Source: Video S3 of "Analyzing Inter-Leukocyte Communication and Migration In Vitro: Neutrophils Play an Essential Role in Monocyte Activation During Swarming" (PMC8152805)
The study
The authors pattern glass slides with an array of small round clusters of Staphylococcus aureus bioparticles (about 30 µm across, 500 µm apart), a model of an inflammation site. They add leukocytes isolated from human blood, film them, and compare the behaviour of different cell types alone or mixed.

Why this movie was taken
It is the neutrophils-alone condition, to be compared with monocytes alone and with a mixture of both. Neutrophils were purified from human blood by negative selection and added at 0.6 million cells/mL to fibronectin-coated glass at 37°C and 5% CO2. No monocytes or drug were added. Green: neutrophils (CellTracker Green, a cytoplasmic dye). Yellow: S. aureus bioparticles (AlexaFluor 594). Single panel of widefield-style fluorescence; one bioparticle cluster is in view. Acquisition covers 0 to 3 h in 159 frames; the exact frame interval is not stated for this file (about 68 s if evenly spaced). No clock is printed. Scale bar 30 µm.

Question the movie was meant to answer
How do neutrophils on their own move and distribute over time relative to the bioparticle cluster, if they respond to it at all?

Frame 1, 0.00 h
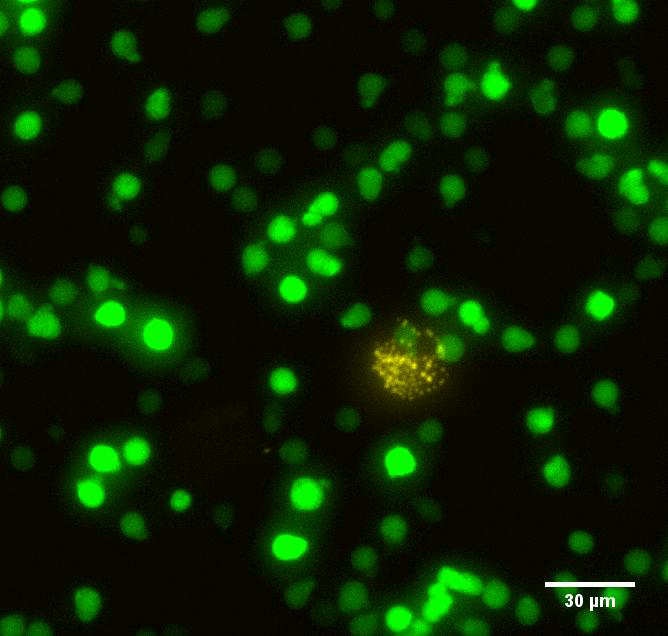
Human neutrophils, the fast first responders of innate immunity, are here settling on fibronectin around a patch of killed *S. aureus* particles that stands in for an infection site. Neutrophils normally grip fibronectin through integrins, polarise with an actin-rich front and a contractile rear, and crawl up gradients of attractants. On contact, they engulf bacteria, helped by complement or antibody if serum is present. From other work, neutrophils that reach a target release LTB4 and chemokines such as CXCL8, which relay the signal outward and can build a swarm. With monocytes absent, the movie tests whether neutrophils can start, sustain and limit such accumulation themselves.

At this point the population looks scattered and mostly unpolarised. Roughly a hundred cells are spread across the field with no ring or crowd around the target, and most are round and about 10 µm wide, though some have a blunt protrusion or elongated body, suggesting early spreading or crawling. Two dim neutrophils already overlap the cluster's edge, so first contact has probably occurred, but one frame cannot separate recruitment from chance landing. Particles are sparser beside them, which could mean early uptake or uneven printing. CellTracker brightness varies widely, probably through dye loading and cell height rather than activation.

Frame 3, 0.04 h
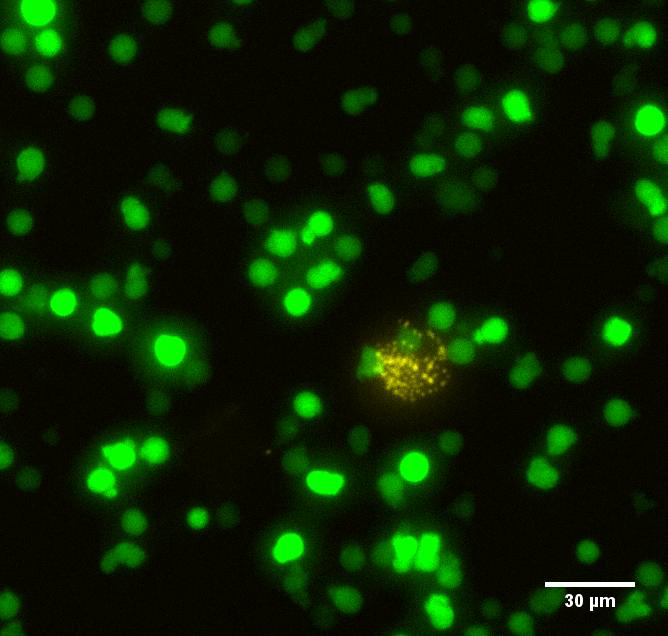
A third neutrophil has now reached the target, the clearest sign so far that cells engage it by active movement. It covers roughly 16 µm in just over two minutes, a typical neutrophil crawling speed, and flattens against the cluster's left flank. One arrival does not show that it sensed a gradient.

Most other neutrophils seem only loosely attached. Round cells and whole neighbourhoods shift several micrometres the same way, largely keeping their spacing, while the bioparticles stay put, so medium flow is probably carrying them; this is not recruitment. Many still change their lobes and protrusions from frame to frame, so their actin cortex is active, but without firm integrin grip this produces little directed travel.

The dim cell on the particles barely moves, suggesting that it is bound there, probably through phagocytic receptors. Its companion slides slightly outward, so that earlier overlap may have been chance contact. No swarm is forming yet.

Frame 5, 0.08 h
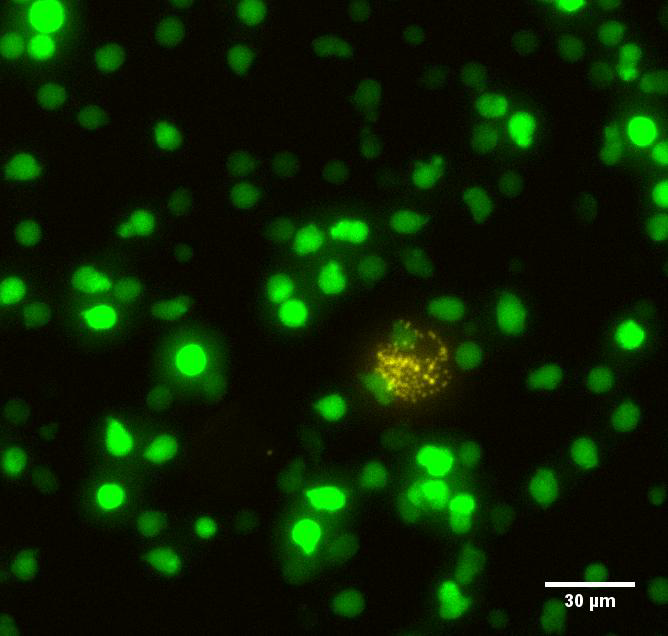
The neutrophils are becoming more motile, but no recruitment wave has formed. The arrival on the left flank stays engaged, sliding about 8 µm along the cluster margin and spreading a lobe over the particles. It is probably probing them through phagocytic receptors and integrins. The dim cell on the particles changes shape in place, and the particle pattern shows no clear loss, so uptake remains unproven.

Below the target, two bright neutrophils travel roughly 20 µm, mostly toward it and against the continuing slow drift of round cells, so they are crawling. They stop short, in a loose group beside other cells, so attraction to neighbours or chance crowding is as likely as sensing bacteria. A bright cell in that group briefly trails a tail, suggesting front–rear polarity.

On the far side, another neutrophil flattens, its dye dimming as it thins, then moves away from the cluster. With such mixed headings and still only two cells on the particles, a shared attractant gradient is not yet evident.

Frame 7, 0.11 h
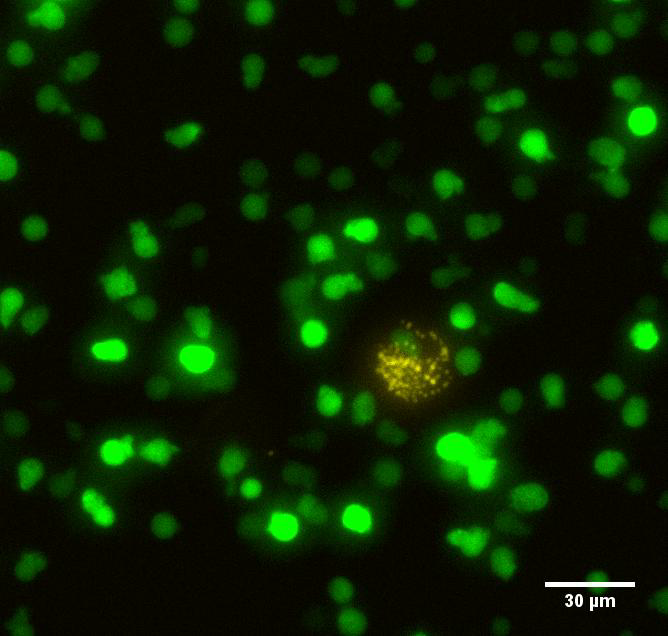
A neutrophil that reached the target has let go, so contact alone is not yet retaining cells. The arrival on the left flank, which I had described as staying engaged, stretches away from the particles and shortens again about 9 µm from its earlier position, just clear of the cluster. It carries no obvious bioparticles, and the margin it leaves looks intact, so it probably probed the surface without a binding strong enough to drive engulfment. Uptake of a few particles would be hard to see. Only the dim cell remains on the particles, shifting slightly inward while the spots show through it.

Below the target, the bright neutrophils pack closer together but stop short of it, so cell–cell adhesion or crowding explains them better than a bacterial cue. A nearby bright pair separates sideways. One bright cell on the other side closes about 9 µm on the cluster, faster than the drift of its round neighbours, yet remains well outside. Headings are still mixed, with no sign of swarm relay.

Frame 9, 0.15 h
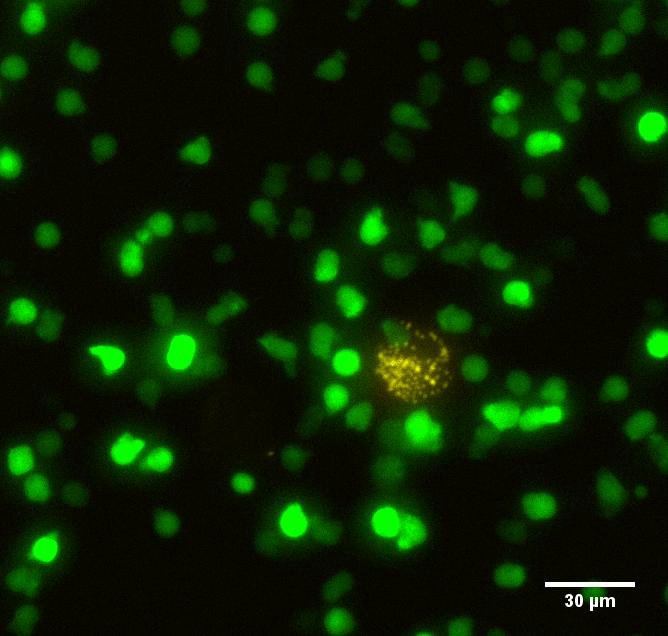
The neutrophils are gathering slightly closer to the target, but none has yet committed to the particles. A round, bright cell on its left covers about 15 µm toward it, against roughly 4 µm of drift in the same direction, so crawling probably supplies the rest; it stops just short of the margin.

The packed group below breaks apart within about two minutes. One bright member ends up almost touching the cluster's lower edge, while others move sideways. This weakens my suggestion that cell–cell adhesion held them; brief crowding fits better. Such split headings argue against a strong shared attractant gradient.

Beside the upper right margin, another neutrophil widens and dims, probably flattening as its integrins grip fibronectin.

The dim cell on the particles slides about 4–5 µm outward to the edge, against the drift, so it is crawling and less firmly bound than I suggested. No particles clearly leave with it, so uptake remains unproven.

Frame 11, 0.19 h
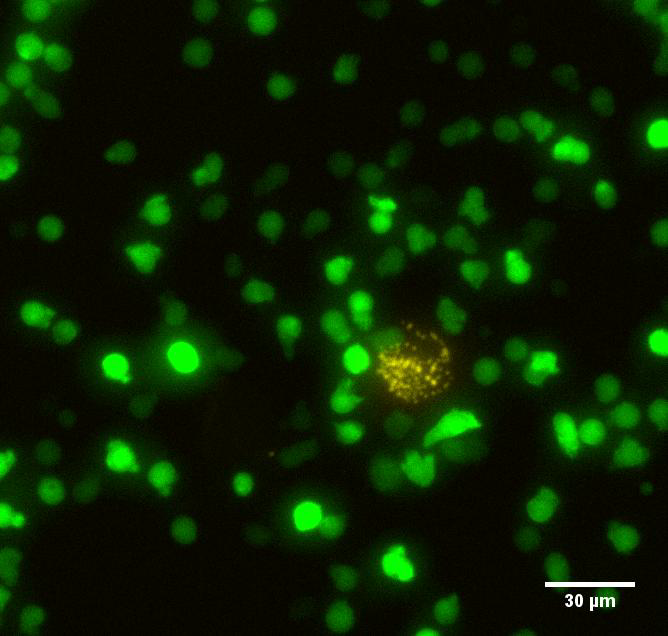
The neutrophils are polarising and crawling more strongly, but still without a shared heading. The bright cell below the target, previously almost touching it, first spreads broadly and then stretches into a wedge with a narrow trailing end. It shifts about 10 µm along the margin rather than onto it, as expected if actin pushes a broad front while myosin draws in the rear. So motility is switched on without clear capture by the particles.

Farther below, a touching pair splits. One member crawls roughly 20 µm toward the target, covering more than half of that in the first minute, while its brighter partner moves about 14 µm away. Opposite headings from the same spot argue against a strong shared gradient.

The round cell on the left edges about 3 µm to the margin, no more than nearby drift, and another just below it briefly points a protrusion toward the target. The dim cell stays on the edge; the particle pattern looks intact, so there is no sign of uptake or a swarm.

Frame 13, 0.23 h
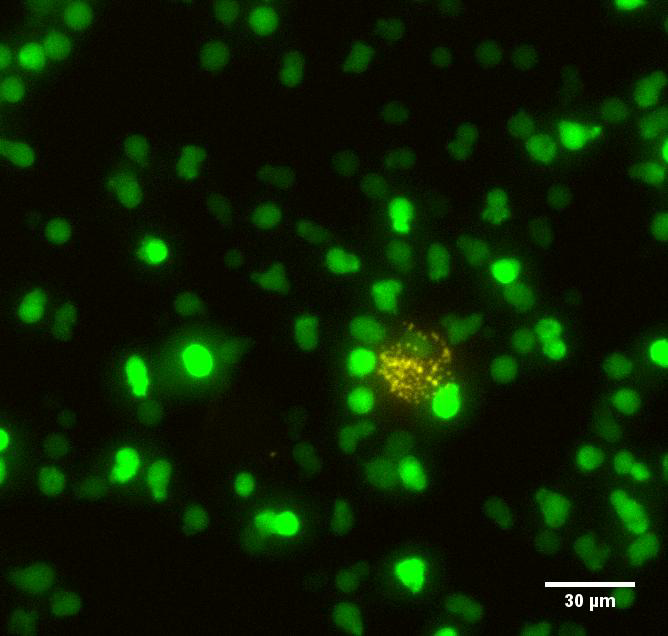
The neutrophils are now making closer contact with the target from several sides, though this is still a handful of cells rather than a swarm. The bright wedge-shaped cell crawls roughly 9 µm onto the lower-right margin, most of it in the first minute, and becomes compact and brighter. It then extends a small lobe along the particles. It probably pulled in its rear and gripped the target, but its glare would hide any uptake.

The dim cell, which had slid to the edge, follows the upper margin and moves about 10 µm into the sparse upper part of the cluster. Its contact is evidently mobile; particles show through it with no clear loss. Another neutrophil elongates to touch the upper-right margin.

On the left, the approaches are less telling because nearby round cells also drift up to 6 µm that way. Farther below, a bright cell puts out a pointed protrusion and crawls about 7 µm away, against the drift, so any attractant signal still seems local or weak.

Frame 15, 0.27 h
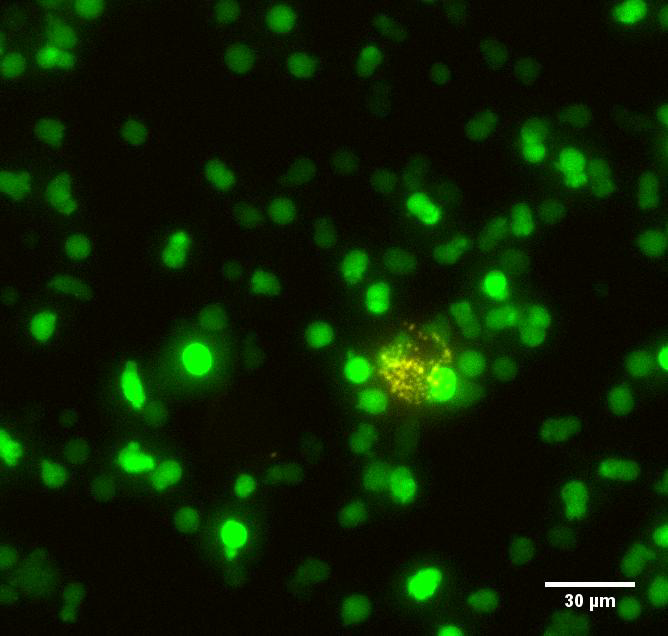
The neutrophils now engage the particles more firmly, with a possible first hint of directed gathering to the right of the target. The bright cell at the lower-right margin climbs about 6-8 µm along the particle edge within a minute, then hardly moves, overlapping several particles. That pause fits phagocytic receptors gripping the target, but spots seen over the cell could lie outside it, so engulfment is unproven.

A dim cell from the upper left crawls onto the particles and thins there, while the earlier dim occupant slides roughly 8-9 µm to the upper-right edge. Contact is gained and lost cell by cell, without obvious particle loss.

On the right and upper right, several neutrophils seem to close about 10 µm on the cluster, opposite to the rightward shift of many round cells on the left. A short-range attractant could explain this, but a bright cell below travels some 17 µm, mostly sideways and slightly away, so no field-wide swarm signal is evident.

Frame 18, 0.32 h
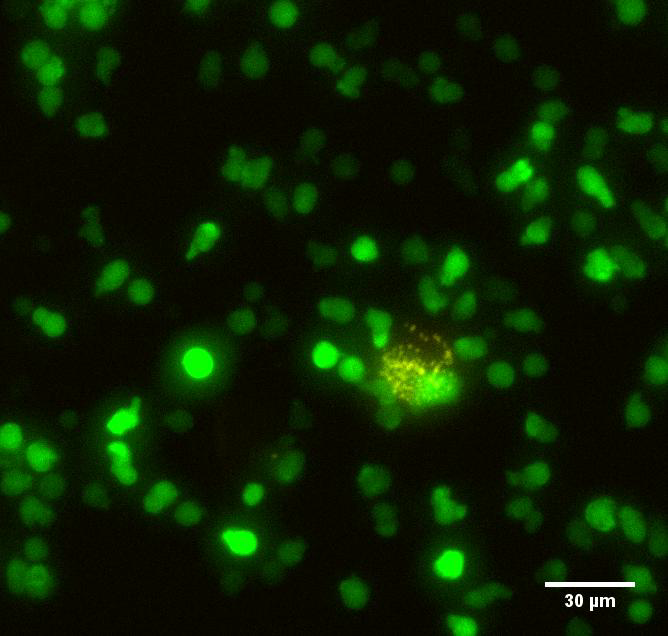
The neutrophil on the lower-right margin now holds the target most firmly. Over about three minutes it spreads steadily from a compact, roughly 10 µm body to about 17 µm across the particles, and its CellTracker signal dims as it thins. Actin-driven spreading under phagocytic receptors is likely, and particles fixed to glass may force it to wrap a surface it cannot swallow. Spots still show through it, so uptake is unproven.

Occupancy elsewhere keeps turning over. Both dim cells leave the particles within the first minute, while another dim cell stretches onto the lower-left margin by the end. From above, a neutrophil closes about 10 µm and points a narrow end at the upper-left edge; another reaches the upper-right edge. On the left, however, a bright cell crawls about 11 µm away, against the rightward drift of round neighbours. The group on the right also loosens, weakening my earlier hint of directed gathering there. One engaged cell has not yet triggered a visible relay.

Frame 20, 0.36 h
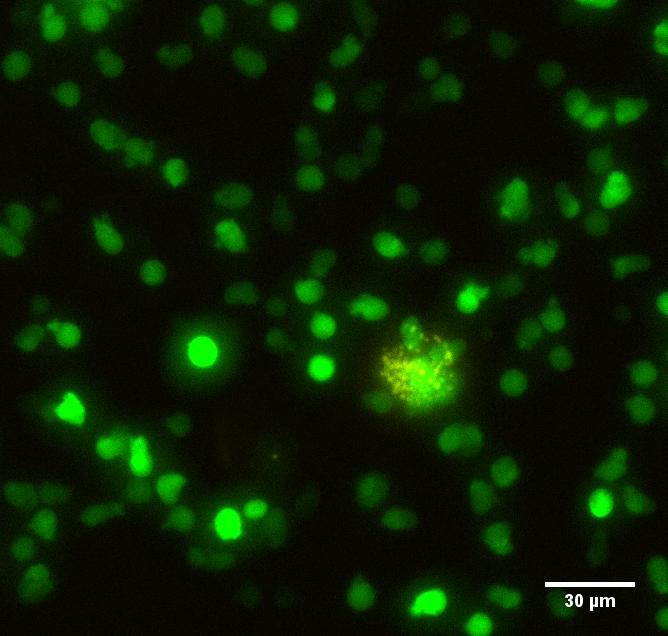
The engaged neutrophil now moves deeper into the target, while visits by others remain brief. It shifts about 4 µm from the lower-right margin toward the cluster's centre and its CellTracker signal dims further, consistent with continued actin-driven spreading and thinning. It stays engaged, but particles are still visible across it, so adhesion is clearer than engulfment.

By the end, two dim cells overlap the previously sparse upper part of the cluster; one probably slid in from the right edge. Meanwhile, the neutrophil that pointed at the upper-left edge draws back about 7 µm, and the one on the lower-left margin ends just off the particles.

Farther out, a cell below appears to stretch and crawl about 20 µm toward the target, whereas a brighter one beneath it travels roughly 14 µm away. On the far left, bright cells meet and part within minutes, one heading outward. Local attraction is possible, but contact has not visibly recruited the wider population.

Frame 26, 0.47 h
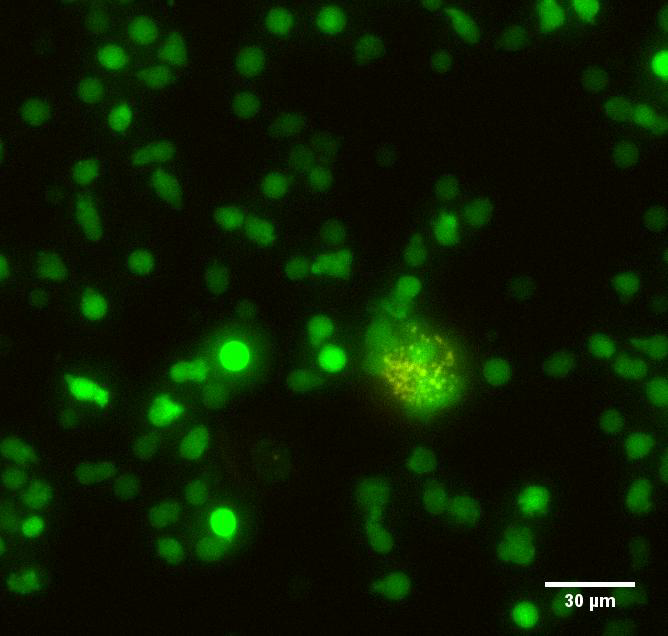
The target is beginning to hold neighbours, and the first to stay are thin, dim neutrophils. The engaged neutrophil keeps the lower right throughout, spread among particles with no obvious loss. Soon after 0.36 h, cells on the sparse upper part flatten and lose their outlines. CellTracker signal there then stays roughly 1.7 times its level before they arrived, instead of clearing as after earlier visits, so at least one has probably been retained, although glare from neighbours adds to the signal. A dim cell also lingers at the left margin. Phagocytic receptors and integrins could hold such spread cells.

In the last minute or so, a bright neutrophil from the upper right appears to crawl about 16 µm sideways to join a short chain of cells reaching the cluster's upper-left edge. The broad, dim cell at the chain's base may be the left-margin cell after creeping upward, or a rounder neighbour that had waited about 10 µm away. LTB4 or chemokines from engaged cells could draw in such close neighbours, but chance encounter followed by retention would look similar.

Far to the left, three neutrophils crawl in loose file for roughly 17–35 µm, partly toward the target. Drift supplies some of this, and another neutrophil above the cluster travels about 20 µm sideways, so a field-wide gradient remains unsupported.

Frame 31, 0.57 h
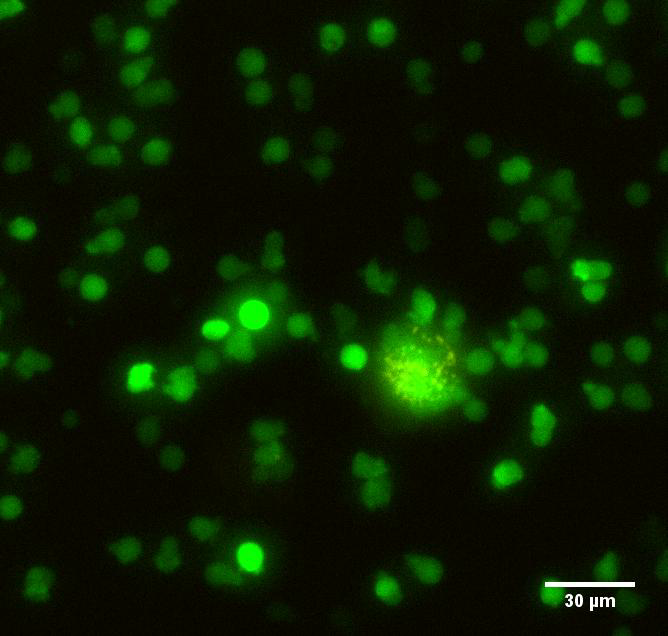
The target is now retaining neutrophils and its neighbourhood is filling, the strongest sign yet of local accumulation. Within about two minutes, CellTracker signal from the upper-left chain shifts onto the particles, forms a compact bright patch, then spreads until individual outlines merge. Several cells probably piled up and flattened through phagocytic and integrin receptors. Many particles remain visible, and this overlap hides any uptake.

By the end, two neutrophils sit against the upper edge, one touches the lower right and a loose group stands just to the right. That group appears too abruptly to trace, so LTB4 or chemokine relay is plausible but unproven.

Below left, a dim, nearly stationary neutrophil carrying or covering a stray particle gains two companions, hinting that even a small target can hold neighbours. Others briefly crowd a bright round cell that itself moves about 15 µm, so neutrophil contacts also form away from visible bacteria. Distant headings remain mixed.

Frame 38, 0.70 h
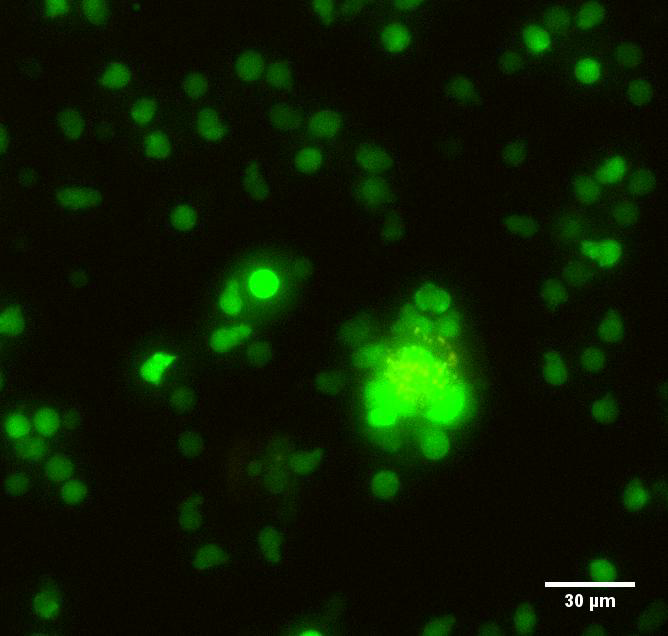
The neutrophils have switched from scattered visits to a self-reinforcing swarm. The loose group to the right closes on the target within the first few minutes, and at least a dozen cells now overlap or touch it. A bright neutrophil from the lower right crawls about 25 µm to the lower edge. Loose files point inward, first from the upper right, then from near the stray particle at lower left. Once shared drift is removed, free cells within about 45 µm of the target move inward at roughly 1 µm/min on average, where in the first 20 minutes they showed no net approach. Such a bias from several sides favours a local attractant, and LTB4 relayed by engaged cells is a probable source.

By the end, a gap of roughly 25 µm has opened to the right, as expected if nearby cells have been captured. Recruitment remains short-range: both files break up with some members left outside, and cells beyond 45 µm show no clear inward bias.

Inside, the mass piles up, briefly sends out points and then rounds into lobes, so the cells are still rearranging. Their overlapping CellTracker signal masks many particles, leaving uptake unproven. The very bright round neutrophil nearby stays round and does not join.

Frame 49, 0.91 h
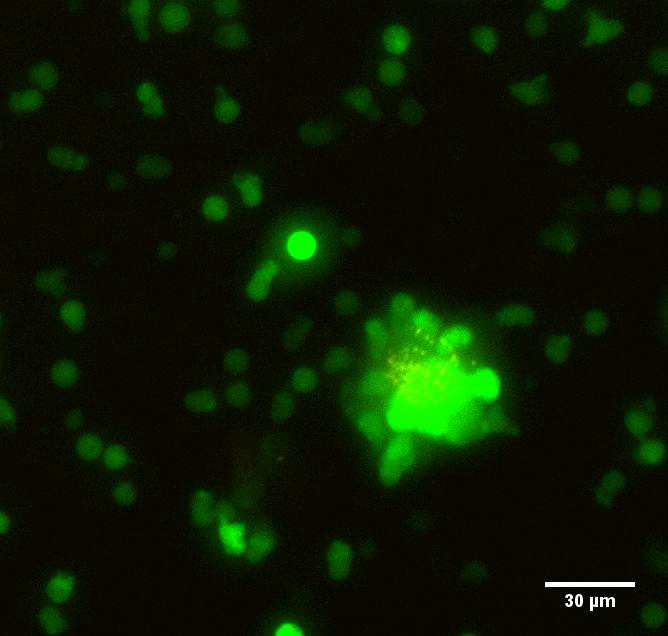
The swarm is still growing: neutrophils now recruit and hold enough neighbours to enlarge the mass from roughly 36 by 48 to 47 by 59 µm, about 30% more area and well beyond the particle patch. Newcomers must therefore be gripping other neutrophils or the glass, not just bacteria. Free cells nearby keep a net inward movement of a little under 1 µm/min, so attraction is still acting at short range. Growth comes in bursts. The mass first compacts, then three cells line up along its upper edge and are taken in within about two minutes. A bright cell approaches from the lower right by some 10 µm and probably joins. LTB4 relay from engaged neutrophils fits this.

The mass is not a fixed clump. Cells cover the upper particles, then separate into lobes that expose them again, largely in place. In the last frame, though, a single particle appears about 7 µm beyond the upper-right rim, the first hint that bacteria are being moved; engulfment is not shown.

Capture remains selective. An irregular bright neutrophil crawls toward the target from the left, then turns and travels roughly 60 µm down past the stray particle in about four minutes, joining two others. It is motile yet not captured, so the attractant probably acts only at short range or competes with other cues. Sparse space beneath and to the right suggests local depletion.

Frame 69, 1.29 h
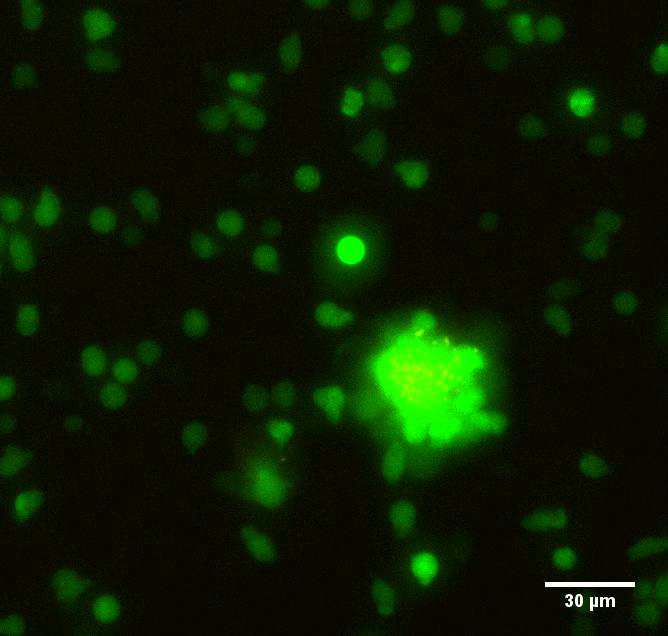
The swarm now consolidates more than it expands: the mass tightens from about 55-60 to 45-50 µm while its dense core grows slightly. Protruding cells along its upper and right edges merge into it by about 1.04 h. New lobes then appear on top and are largely absorbed, leaving a brighter, more continuous CellTracker mass. Contractile cortex and integrin-based cell–cell grip probably pack and stack the cells.

The bacteria are starting to be moved. The single particle beyond the upper-right rim shifts about 9 µm farther by 0.99 h and then hovers near the swarm's edge, while most of the patch keeps its pattern. No bright neutrophil surrounds it at first, so a dim cell may be carrying it or it may have been torn loose.

Around 1.10 h five or so neutrophils crowd the very bright round cell, some bridging toward the swarm, then most disperse; without a target they do not stay. At the end, a broad, blurred neutrophil covers or adjoins the stray particle, while the trio below it has split up, its bright member travelling roughly 45 µm outward.

Distant cells keep mixed headings. About a third fewer are free than at the start, but some 70–80 remain, and the inward bias of nearby cells is no longer clear. Recruitment has therefore probably slowed because the attractant's reach is short or fading, with thinner supply a lesser factor.

